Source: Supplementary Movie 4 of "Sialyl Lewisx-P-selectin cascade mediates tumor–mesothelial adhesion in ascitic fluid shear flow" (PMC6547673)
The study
The authors perfuse spheroids of ovarian cancer cells through microfluidic channels coated with human peritoneal mesothelial cells or with purified selectin proteins, and test which surface molecules affect how the spheroids interact with the wall under flow.

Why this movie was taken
It is the P-selectin test on patient material. Tumour spheroids from the ascites of a patient with ovarian cancer, fluorescently labelled (green; the methods name CMFDA CellTracker, a whole-cell dye), are perfused at a shear stress of 0.05 dynes per square cm over a channel coated with P-selectin-Fc recombinant protein. There are no mesothelial cells in this channel. A companion movie shows spheroids from the same patient on the Fc control. Single panel, fluorescence microscope, 4x objective according to the methods; 1 image per second, printed clock 0 to 29 s. Printed scale bar 100 µm. The flow direction is not stated.

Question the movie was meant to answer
How do the patient's spheroids move over a P-selectin-Fc surface under flow, and do they interact with it?

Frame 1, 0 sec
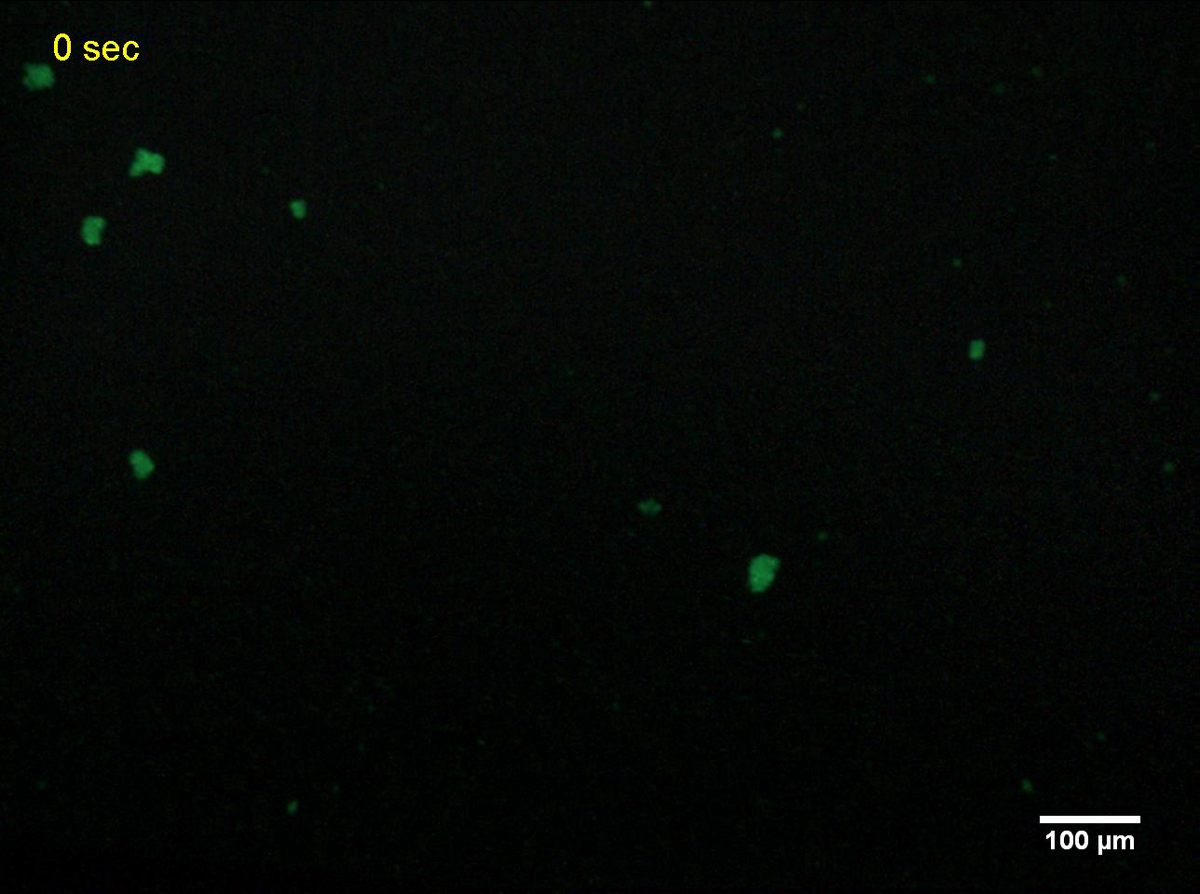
Ovarian carcinoma cells shed into ascites survive as small cohesive clusters, and to seed the peritoneum they must be captured by its mesothelial lining while fluid drags them along. Here that wall is reduced to one molecule: P-selectin-Fc, a lectin that, in leukocytes and other tumour cells, binds sialylated, fucosylated glycans on ligands such as PSGL-1 or CD24 through bonds that form and break quickly. Such bonds typically slow a cell into tethering or rolling rather than locking it in place. A spheroid presents many cell surfaces at once, so several short-lived bonds could share the load, which is light at 0.05 dyn/cm². The test is whether the patient's spheroids travel freely, roll slowly, or stop.

CellTracker, retained in the cytoplasm, shows about eight sparse, separate bodies. The largest is about 40 µm long, and several lobed clusters of about 25–30 µm probably hold only a few cells each; the smallest, near 15–20 µm, could be single cells or doublets. Fainter specks may be debris, small cells or objects out of focus. The clusters show no obvious motion streaks, but one frame cannot separate bound from moving spheroids, and the dye reports neither ligand nor bond.

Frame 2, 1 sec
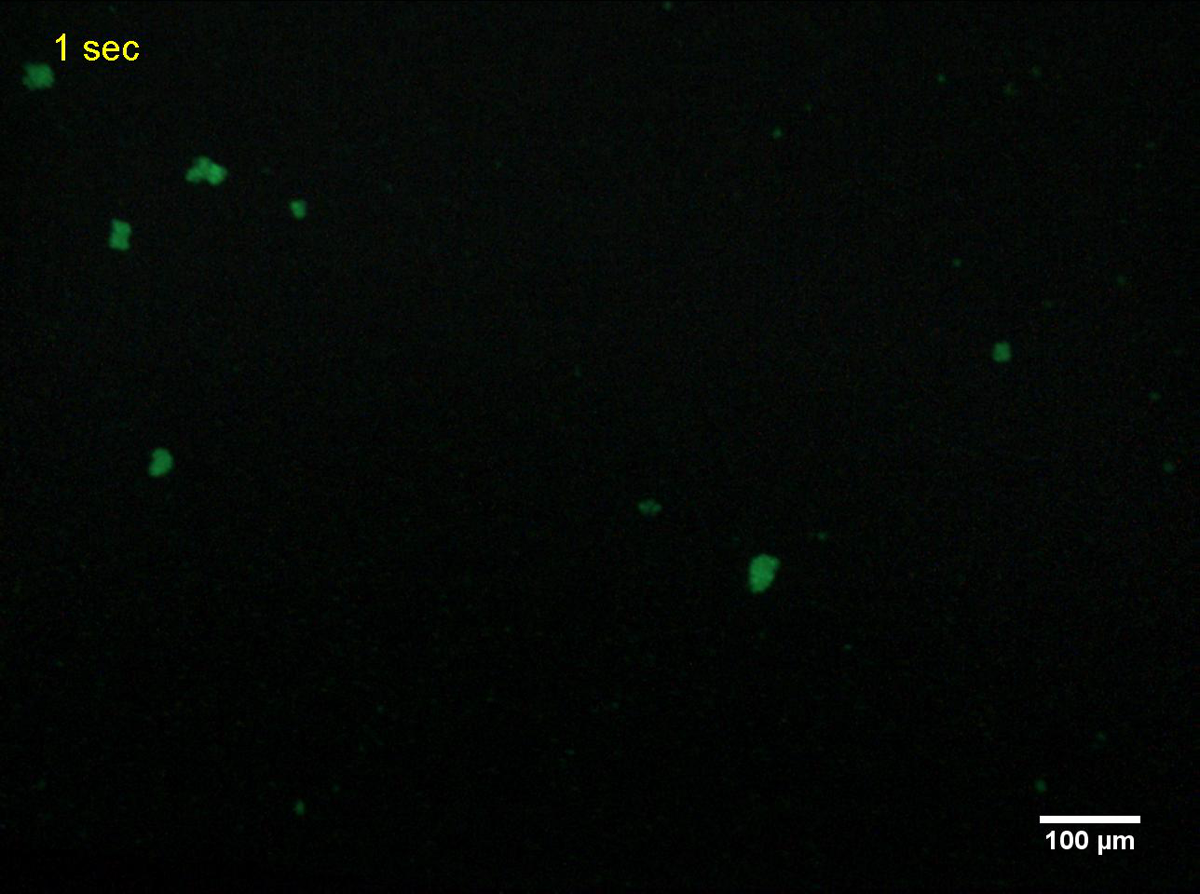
The flow is sorting the patient's spheroids into moving and held populations, as expected if wall contacts differ between clusters. Four of the eight larger bodies, including the biggest, stay put for this second, so something resists the drag on them, plausibly P-selectin bonds. The other four all travel the same way, which reveals the flow direction, but at different speeds: the three-lobed cluster covers about 60 µm, the middle cluster about 28, the small downstream body about 25 and the lowest cluster about 19.

The moving multicellular clusters also turn, changing outline while staying cohesive. That fits rolling, but shear also tumbles an unattached cluster. At this stress, assuming a water-like medium, the shear rate is about 5 per second, so a free cluster of this size near the wall should move at tens of µm/s. In the companion Fc channel, spheroids from the same patient average about 24–30 µm/s and turn in the same way. The fastest is therefore probably little restrained, and the slower ones need no braking by P-selectin to explain their pace. The held bodies are the better sign of adhesion, though one second is short.

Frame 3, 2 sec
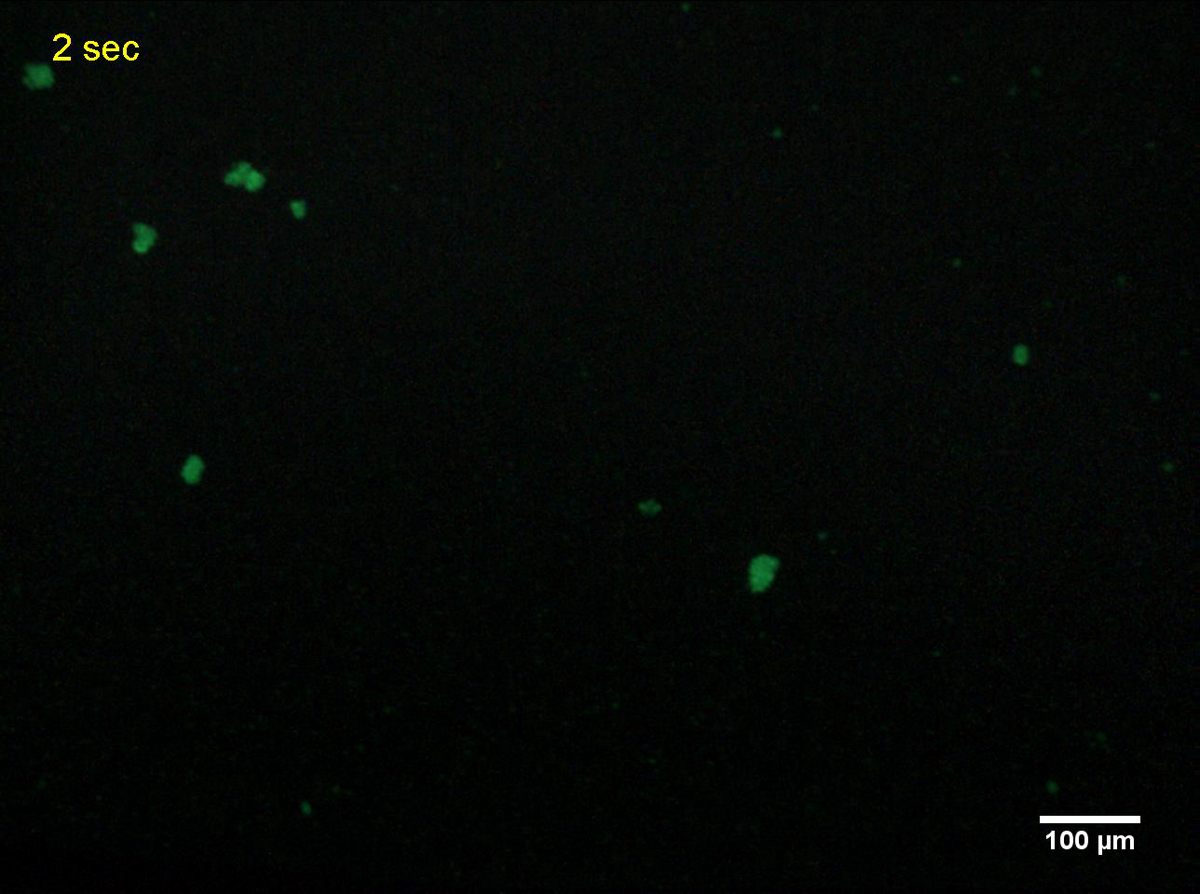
The moving spheroids change pace under the same flow, mostly by slowing, so varying contact with the wall or orientation probably adds to whatever the flow is doing. The three-lobed cluster slows from about 60 to 39 µm/s, the middle one from about 28 to 24, and the small body downstream from about 25 to 19. Only the lowest of the three upstream moving clusters speeds up, from about 19 to 32 µm/s. Two drifting specks also slow by about 15%, so a small shared dip in flow or uneven frame timing may contribute, but it cannot explain the lowest cluster's gain or the full loss by the three-lobed one.

Brief P-selectin bonds forming and breaking would give such individual fluctuations, but a lumpy cluster tumbling near a wall also changes speed without bonds. The two slower lobed clusters present new outlines, consistent with turning, whereas the three-lobed one looks almost unchanged and shows no clear turn. At 39 µm/s it is still faster than the average free spheroid on Fc.

The four held bodies, including the largest, have now resisted drag for two seconds, longer than a momentary pause.

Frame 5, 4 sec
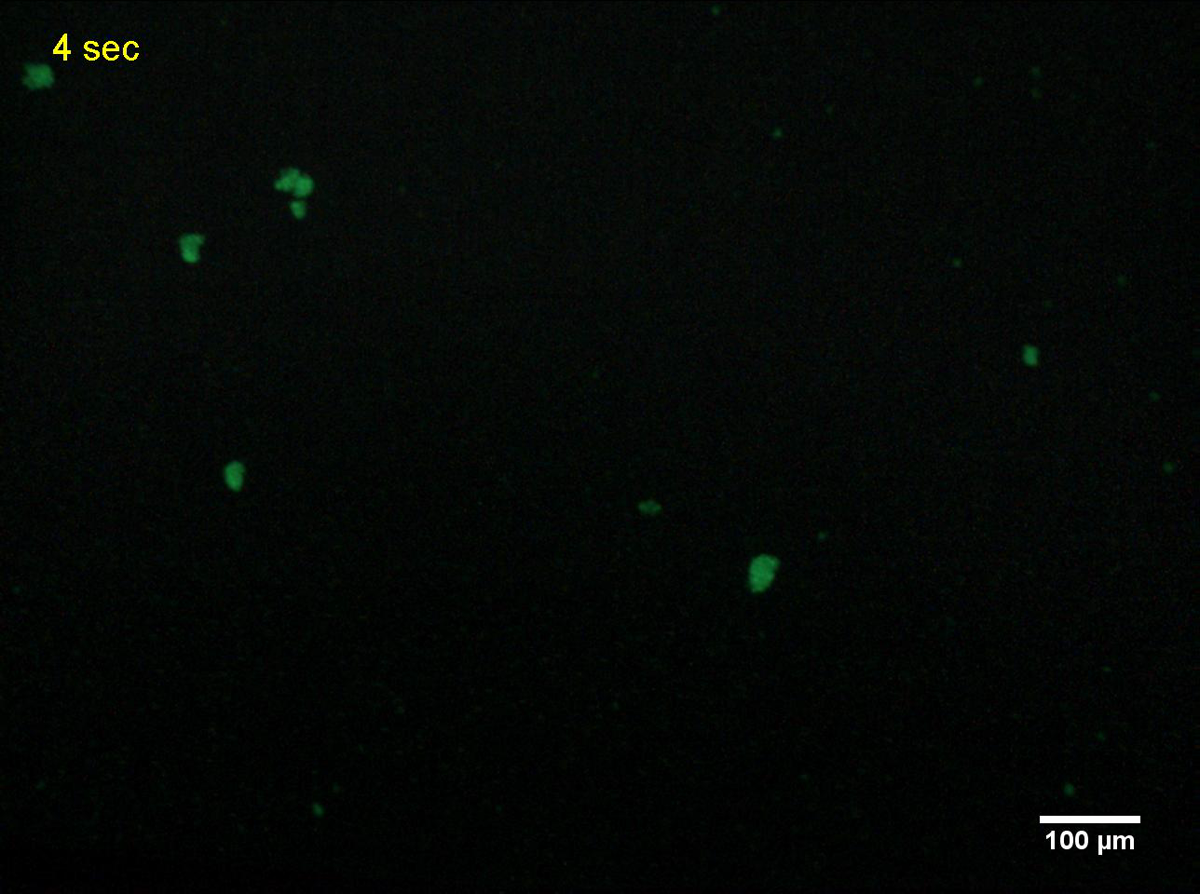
Some of the patient's spheroids lose more speed, and one may now have been caught by the wall. The small downstream body advances about 10 µm, then shows no measurable displacement in the last second, as a new tether might produce, though one second could be a pause. The three-lobed cluster drops to about 24–26 µm/s, less than half its first speed, but that is still the ordinary pace of unarrested spheroids on Fc, so it need not mean binding.

The lowest upstream cluster slows to about 24 and then 19 µm/s, while the middle one drops to about 18 and then recovers to about 30 µm/s as its outline turns. Such stop-and-go fits P-selectin bonds failing as the cluster rolls, but also an uneven body tumbling near the wall. All four slow in the first second, and two drifting specks slow by only about 10–15%, so a dip in flow may add to this but cannot halve a spheroid's speed.

The four held bodies do not move. The three-lobed cluster draws alongside a small one, leaving almost no gap, without visibly displacing it or joining it.

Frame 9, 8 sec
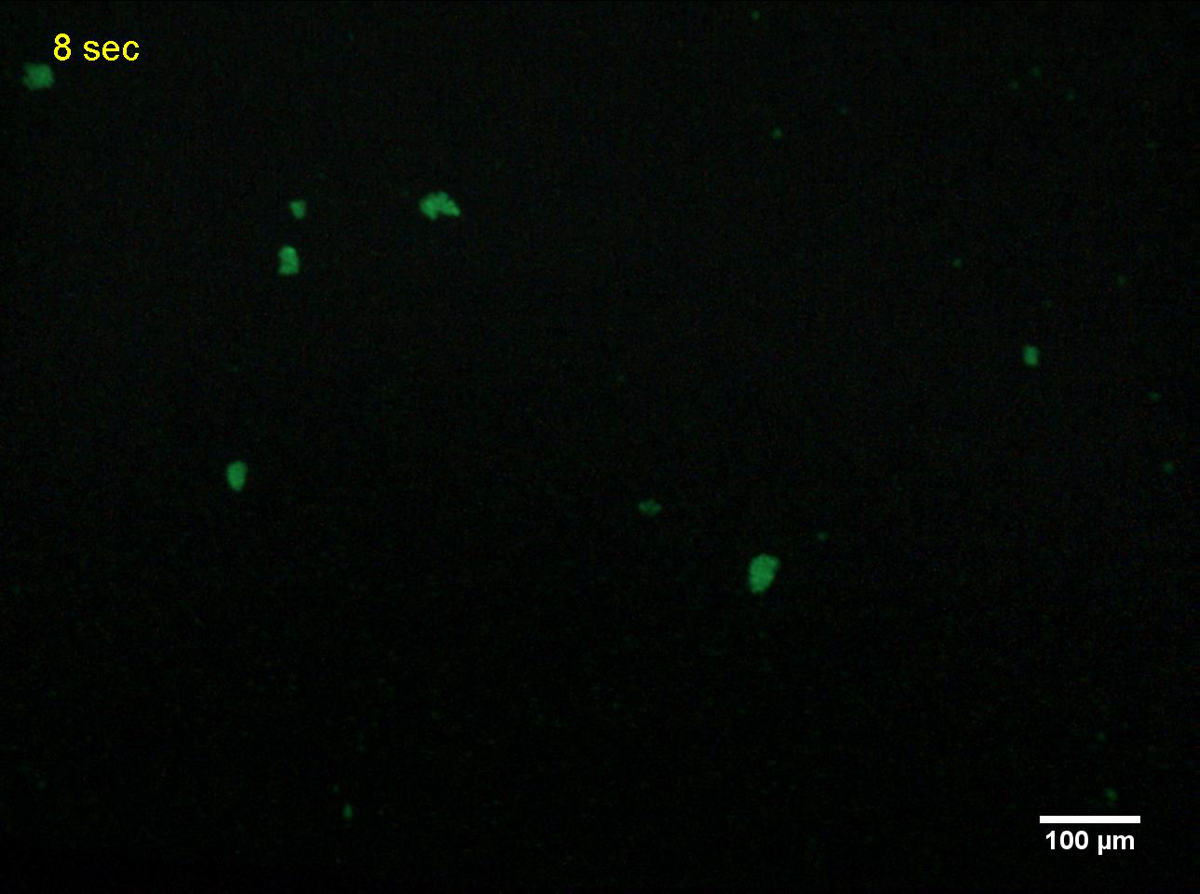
The P-selectin wall now seems to capture one spheroid while letting another pass. The lowest upstream cluster, travelling at about 19 µm/s before, creeps only about 2 µm in four seconds and stops turning, and the small downstream body has not moved either, so its pause is now a sustained arrest. Six of the eight larger bodies are held, while neighbouring spheroids and small specks keep drifting, so the flow has not stopped. Enough bonds have probably formed under each cluster that single ruptures no longer free it, although nonspecific sticking would look the same.

The three-lobed cluster does the opposite. Its slowest second, about 19 µm/s, is the one in which it squeezes past its small held neighbour with their outlines almost touching. Once clear, it accelerates to about 28 and then 49 µm/s, presenting a new outline each second. My earlier impression of a general loss of speed was therefore wrong for this cluster. It may have shed tethers to the wall, brushed free of the neighbouring cell or tumbled into faster fluid; the small body itself is not dislodged. The middle cluster keeps turning at a steady 24 µm/s or so, which fits rolling but does not prove bonding.

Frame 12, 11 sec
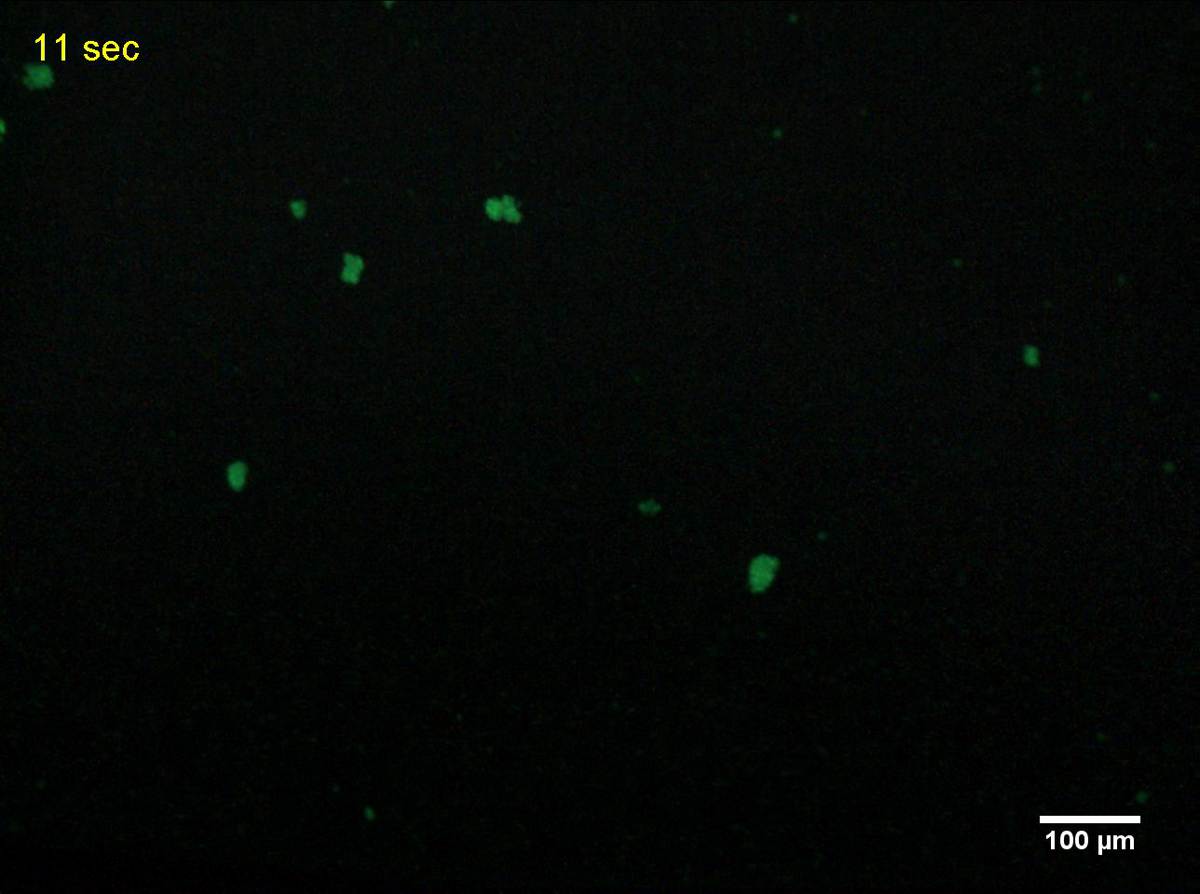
The three-lobed spheroid's escape was temporary, and the wall region is braking it again. After nearly 50 µm/s at the last note, it covers about 28, 20 and then 14 µm in successive seconds. Its outline also changes less than before, with a cleft between lobes appearing by the last frame, so turning and travel seem to slow together. Fresh P-selectin bonds forming as new cell surfaces meet the wall would brake it this way, although an irregular cluster tumbling closer to the wall could also slow without bonding. My suggestion that it had shed its last tethers therefore cannot mean lasting release.

The middle cluster keeps turning at about 19–25 µm/s, so bonding, if present, slows it without stopping it. Small specks drift steadily at roughly 7–12 µm/s, ruling out a failing pump.

All six held bodies stay put, so the lower upstream cluster's capture has lasted. A new small body enters from upstream.

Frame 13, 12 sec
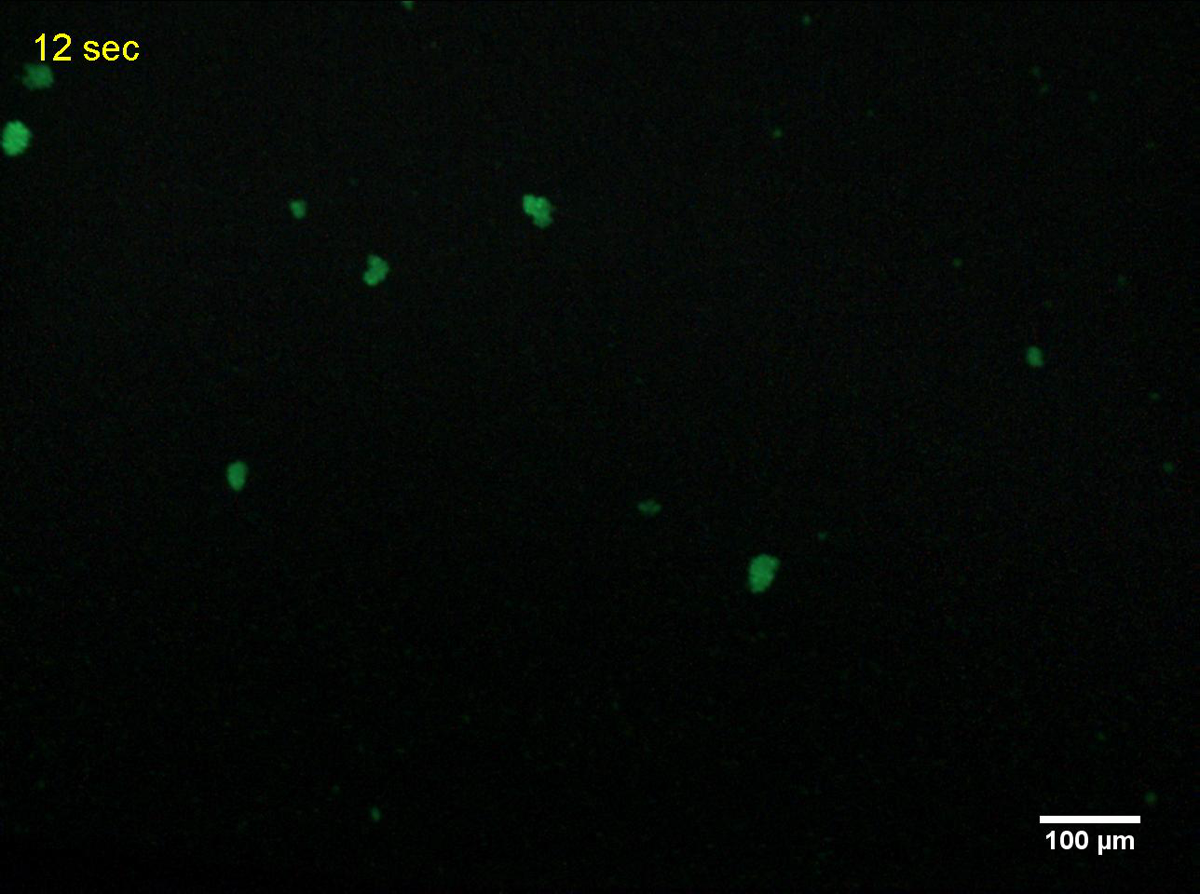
The three-lobed spheroid breaks out of its slowdown, again without lasting capture by the P-selectin wall: it covers about 33 µm, against 14 µm the second before. Its outline turns as it speeds up, so turning and travel recover together. That fits rear bonds failing and letting the cluster pivot forward, although an uneven, unbound cluster could lurch the same way. The middle cluster also presents a new outline while keeping to about 24 µm/s.

The small downstream body, arrested since about 4 s, shifts roughly 4 µm downstream and changes outline slightly. The other five held bodies show no displacement, so this is probably a local slip, perhaps from losing some bonds, but one second cannot show release.

The newcomer I called small, when only its edge was in view, is a cohesive spheroid about 30–37 µm across, probably of several cells. Its leading edge advances about 25 µm, close to the middle cluster's pace, but one interval cannot show whether the wall is braking it.

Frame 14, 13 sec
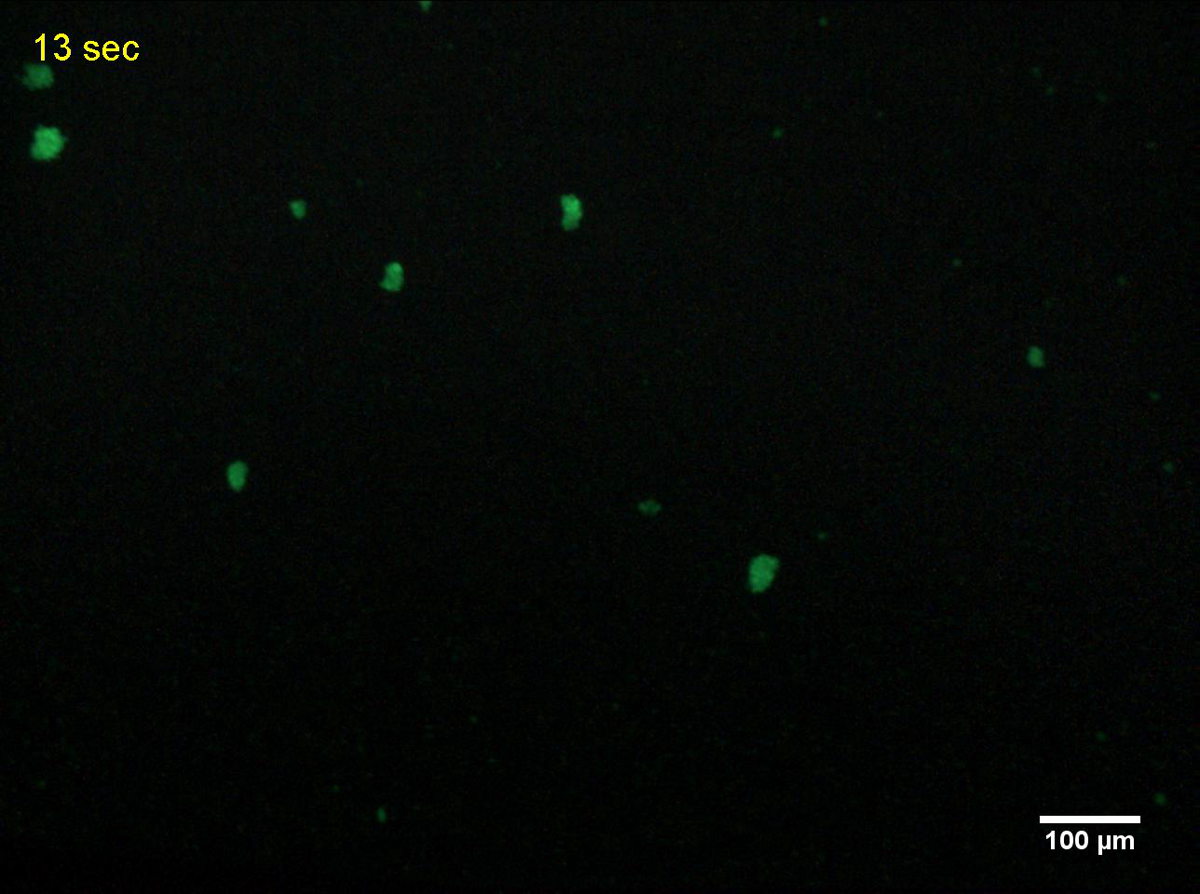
The three-lobed spheroid keeps moving freely enough that its last recovery was more than a one-second lurch: it covers about 35 µm while turning to present a narrower, upright outline. The middle cluster also turns but advances only about 19 µm, so P-selectin may be braking these clusters unequally, although size, shape and height above the wall could also separate them. If the faster one rolled without slipping, that distance would need roughly a third of a turn. Unattached tumbling at the estimated shear rate gives a similar figure, so a changing outline alone cannot prove adhesion.

The newcomer, now fully in view and about 35 µm across, travels roughly 30–35 µm, faster than the middle cluster; it stays cohesive and passes below a held spheroid without slowing visibly.

The small downstream body shifts only about 1 µm, so its earlier slip has not become release. Probably its remaining bonds, or nonspecific sticking, still hold it. The other five held bodies stay put.

